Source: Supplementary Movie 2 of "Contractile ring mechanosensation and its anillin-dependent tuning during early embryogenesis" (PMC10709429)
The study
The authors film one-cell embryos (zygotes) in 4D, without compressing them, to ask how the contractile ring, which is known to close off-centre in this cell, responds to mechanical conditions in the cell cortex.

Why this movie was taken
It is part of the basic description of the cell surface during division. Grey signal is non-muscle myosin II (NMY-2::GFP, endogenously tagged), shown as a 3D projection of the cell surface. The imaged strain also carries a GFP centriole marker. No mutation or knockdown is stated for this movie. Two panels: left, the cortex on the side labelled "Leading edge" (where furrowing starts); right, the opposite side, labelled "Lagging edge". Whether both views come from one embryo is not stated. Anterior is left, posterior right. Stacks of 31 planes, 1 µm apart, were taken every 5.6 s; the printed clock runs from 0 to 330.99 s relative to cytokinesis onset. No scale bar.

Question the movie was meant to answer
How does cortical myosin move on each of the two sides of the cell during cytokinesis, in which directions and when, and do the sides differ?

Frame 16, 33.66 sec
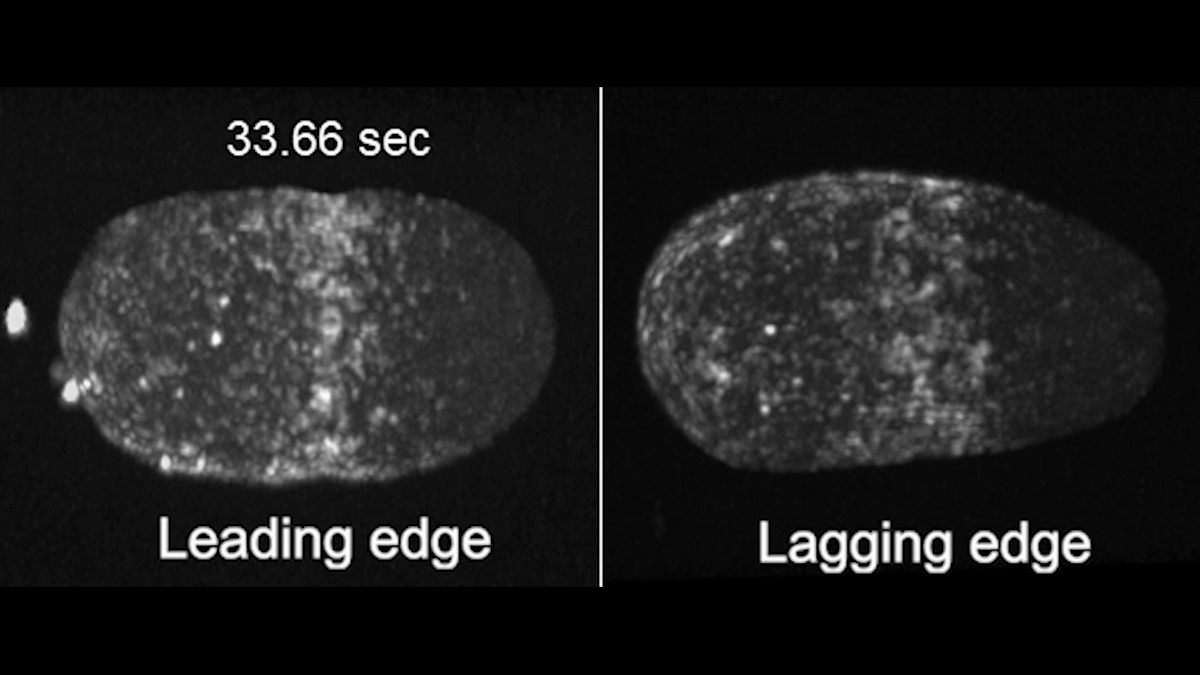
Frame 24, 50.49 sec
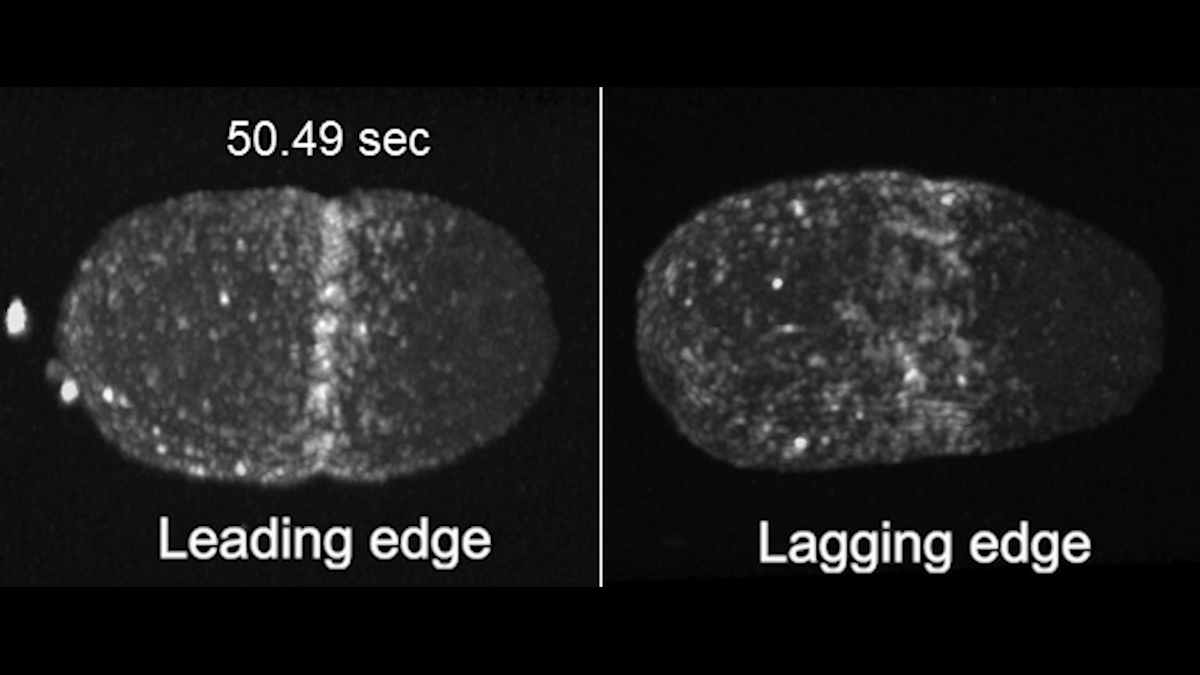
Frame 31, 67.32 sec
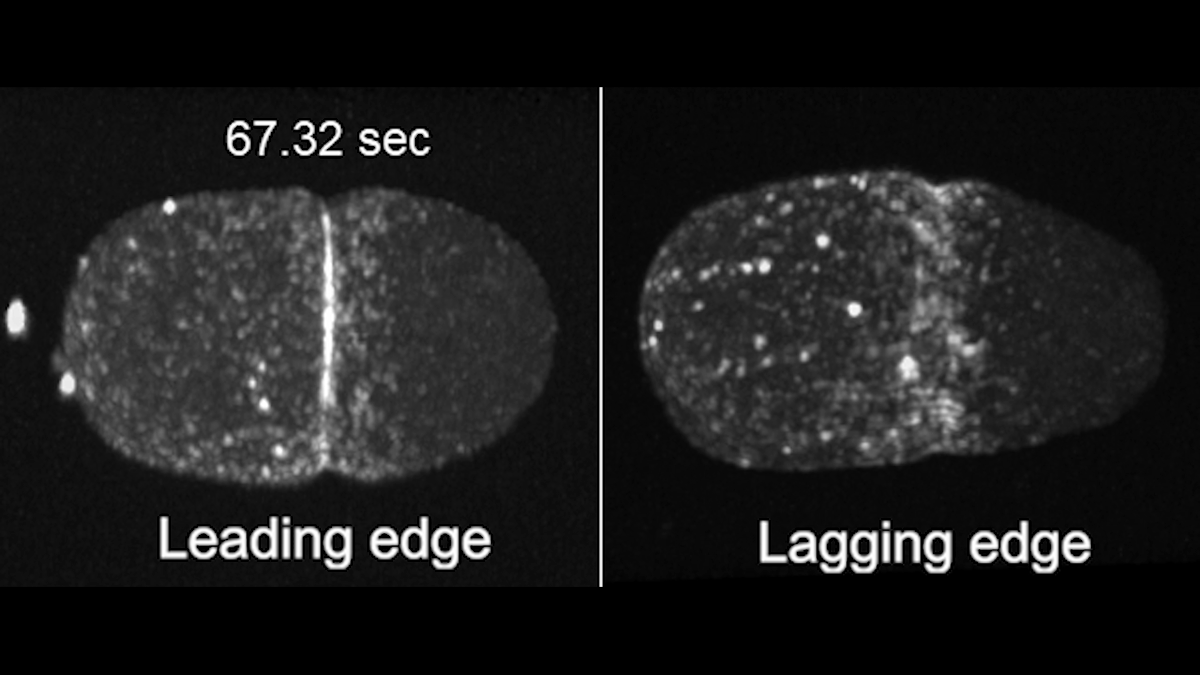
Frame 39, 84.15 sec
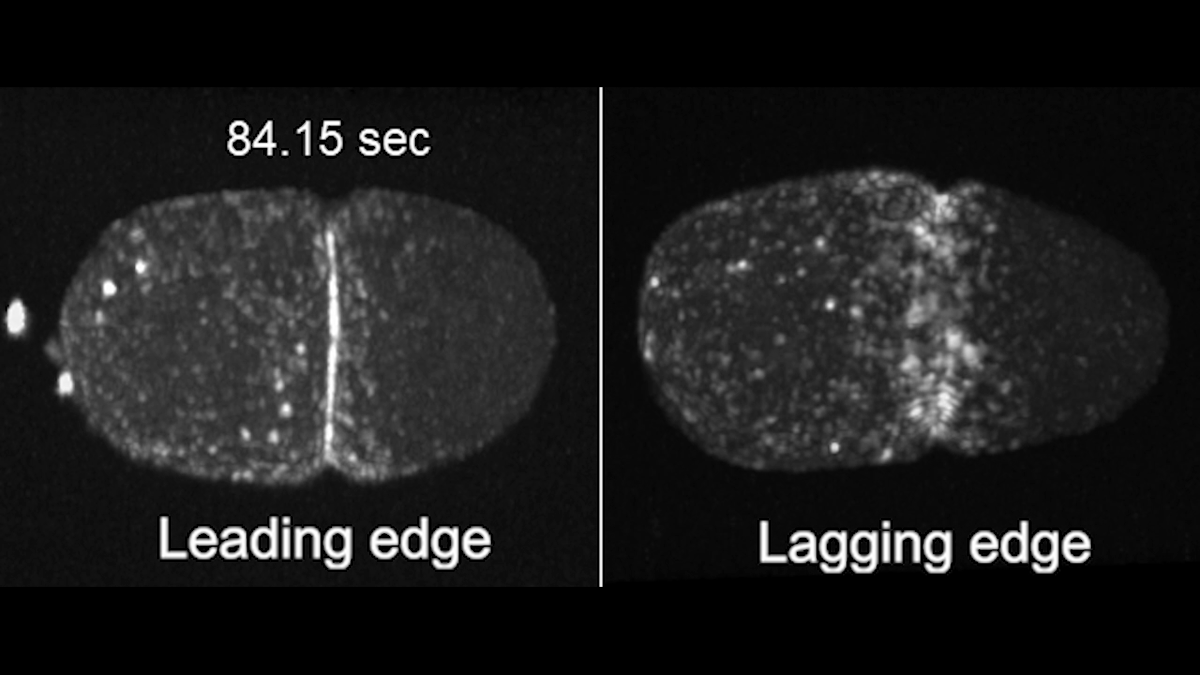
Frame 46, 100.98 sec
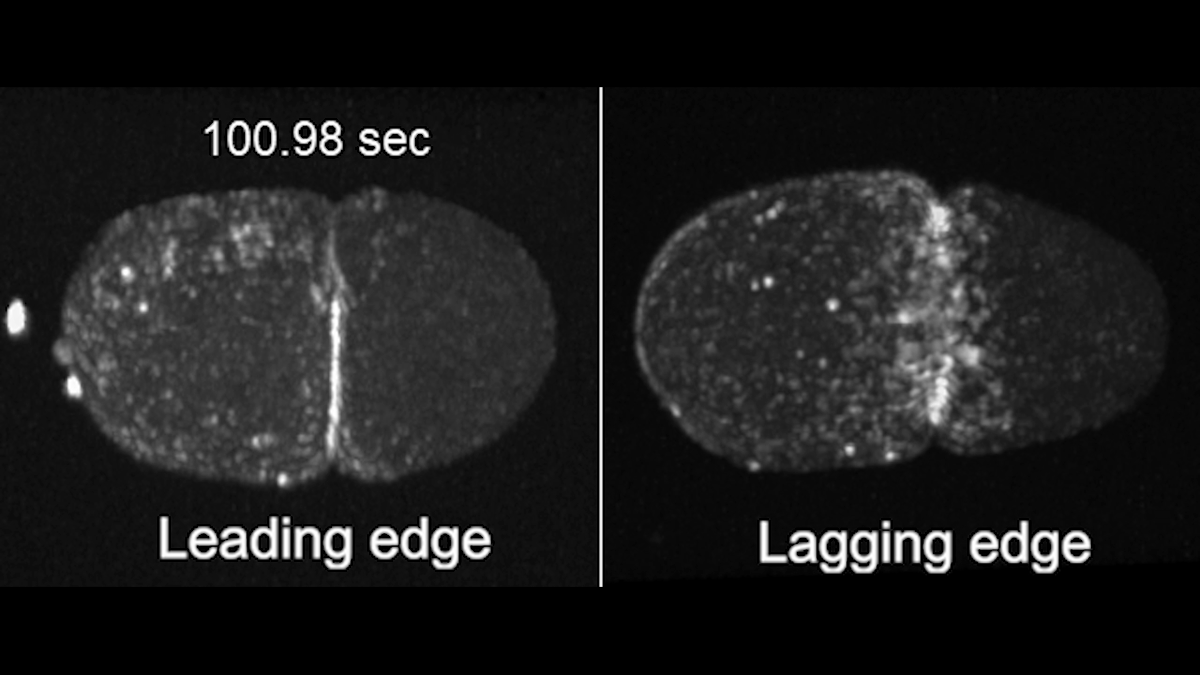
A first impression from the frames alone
Bright round foci come in two waves separated by a quiet period during ring closure. Seen: compact dots appear at about 34 s, are conspicuous at about 56-90 s, become few and dim at about 110-190 s, then return from about 207-235 s and become abundant from about 263 s. The quiet interval coincides with strong furrow lines, and the second wave rises as the lagging line fades. Both waves are strongly biased to the anterior. Inference: the ring and the foci may compete for myosin or its activators, or cell-cycle-timed RhoA activity or membrane trafficking may permit foci only before and after ring constriction. The centriole marker cannot account for so many dots. The notes treat mainly the late increase, not the two-wave pattern.

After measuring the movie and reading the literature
Bright dots fade mid-division, then return
In one movie of a dividing worm egg, bright compact dots (probably myosin) appear on the front half early in division, almost vanish for about 100 seconds, then return in larger numbers, but the early burst was not clearly seen in the one other normal embryo that could be checked, and the cause is untested.

What is missing comes first: the early burst is not clear in the one other control embryo, and no mechanism could be tested from these files.

Early in division the front half of the worm zygote carries compact bright dots in the myosin channel. Do they come in two bursts with a lull between? In this movie, in 2 of 2 views, they do. Across 60 unique time points, mean bright-dot counts on the leading side are 3.0, 9.4, 0.67 and 13.5 for 0-28, 56-90, 110-196 and 263-331 s; on the lagging side 4.8, 10.3, 1.67 and 17.9. A threshold-free measure follows the same course, births fall in the lull, and the background drifts smoothly.

The description needs narrowing. Only the brightest dots show a first burst. Dimmer speckles are plentiful at time zero, thin to a minimum during the lull, and recover: one trough. The first burst is therefore a few bright foci emerging from a thinning speckled cortex.

Movie 1 is the only usable independent control (Movie 3 looks like the same embryo). Its anterior dots decline from before cytokinesis onset, with a small bump to 4-5 dots at about 0-35 s, none at 50-90 s, and a slight rise near 260 s. Projection and scaling differ and it ends too early for the main second burst. The first burst is thus clear in 0 of 1 other embryo. Movie 2's panels have different outlines and may be two embryos, which is unstated.

Why the lull? A local effect of the surface furrow is disfavoured: on the leading side dots and furrow line rise together (rho 0.86), and the lull outlasts that line by about 100 s. But the ring has by then moved inward, and total ring myosin in controls peaks near 120 s (Fig. 9e), so a shared pool survives. Flow toward the ring may clear leading foci, but lagging foci vanish while moving on net the other way. Linked dots are slower than dynein-carried particles, though my tracking would miss fast ones. I lean, at about 45%, to cell-cycle-timed remodelling: anterior formin puncta and filopodia are known to vanish and to reappear at cytokinesis onset, though their known gap falls earlier, and anterior actin also changes with cell-cycle phase.

In the parts I examined, the source paper uses foci as flow tracers and does not count them over time; Figs 4 and 8 were not opened. This is a probable myosin example of known phase-dependent anterior puncta, seen in one movie. The decisive test is foci counts across the authors' control stacks, aligned to their mCherry::H2B signal.

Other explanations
1. Competition with the ring for myosin (about 20%). Against a local surface form: on the leading side dots and furrow line rise together at 0-110 s (Spearman 0.86), and the quiet lasts about 100 s after that line leaves the surface; the lagging second rise starts near 207-218 s with the line still at about 165 of a 195 maximum. Limit: the ring has moved inward, so a surface line does not measure it. For: lagging dots and line are anticorrelated after 110 s (-0.89), though opposite slow trends would give that; control total ring myosin peaks near 120 s and then falls (Fig. 9e), so a cell-wide pool is not excluded. Same-embryo ring totals are needed and unavailable here. In MRLC knockdown large foci persist beside a bright ring and look fewer later (by eye): ambiguous.
2. Flow clearance (about 15%): the paper shows foci entering the ring (Fig. 3). For: leading wave-1 dots move +15 px on median toward the ring. Against: lagging dots move -9 px yet clear too, and births also fall.
3. Dynein-carried cortical myosin particles, PMC7401816 (about 10%). For: rows of dots near 67-73 s. Against: reported about 0.7 um/s against about 0.1 here; but my linking limit (22 px per step) would miss fast ones, and a projection does not give depth. Does not explain wave 2.
4. Vesicle, another GFP source, or embryo-specific imaging effect (about 10%). GFP::SAS-7 marks centrioles, too few for 10-20 dots, and H2B is mCherry; background is smooth. One channel cannot exclude a non-myosin source.

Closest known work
Nearest: PMC6679585 (opened by passage): anterior CYK-1 puncta and PH-PLCd1 filopodia in the zygote, high, then largely absent, then back at cytokinesis onset. Same: anterior dots that vanish and return with cell-cycle phase, with a return at about the time of wave 1. Left as new: a myosin channel, a quiet gap during ring closure, and a second rise in AB, in one movie.
PMC2323969 (opened by passage): anterior actin meshwork, then puncta, then clearance before the ring. Differs: actin; no return described in the passages read.
PMC7401816 (opened by passage): myosin II particles leave the polar cortex in anaphase by dynein. Differs: fast, mid-plane, one period.
PMC5354522 (not opened, abstract): RhoA oscillator and pulsatory myosin foci in the zygote; no two waves about cytokinesis in the abstract.
PMC6063732 (not opened, abstract): cortical flow and ring components; no foci waves in the abstract.

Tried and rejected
Movie 1 posterior counts and the first anterior crop were invalid (graph panel included, upper cell missed); only the corrected anterior counts of a check are used, and one bright persistent dot there is probably a centriole. Movie 3 lateral counts are contaminated by flow arrows: by eye only. Whole-course ring/foci correlations (0.15 leading, -0.78 lagging) disagree and reflect slow trends, so were not used as evidence for competition. Centriole tag and display gain rejected as the main causes. Panel silhouettes differ (length 506 v 540 px; height at 80% of length 261 v 228), suggesting two embryos, but projection tilt could do it. A cell-cycle alignment, 3D counts and a myosin-only strain could not be run from these files.

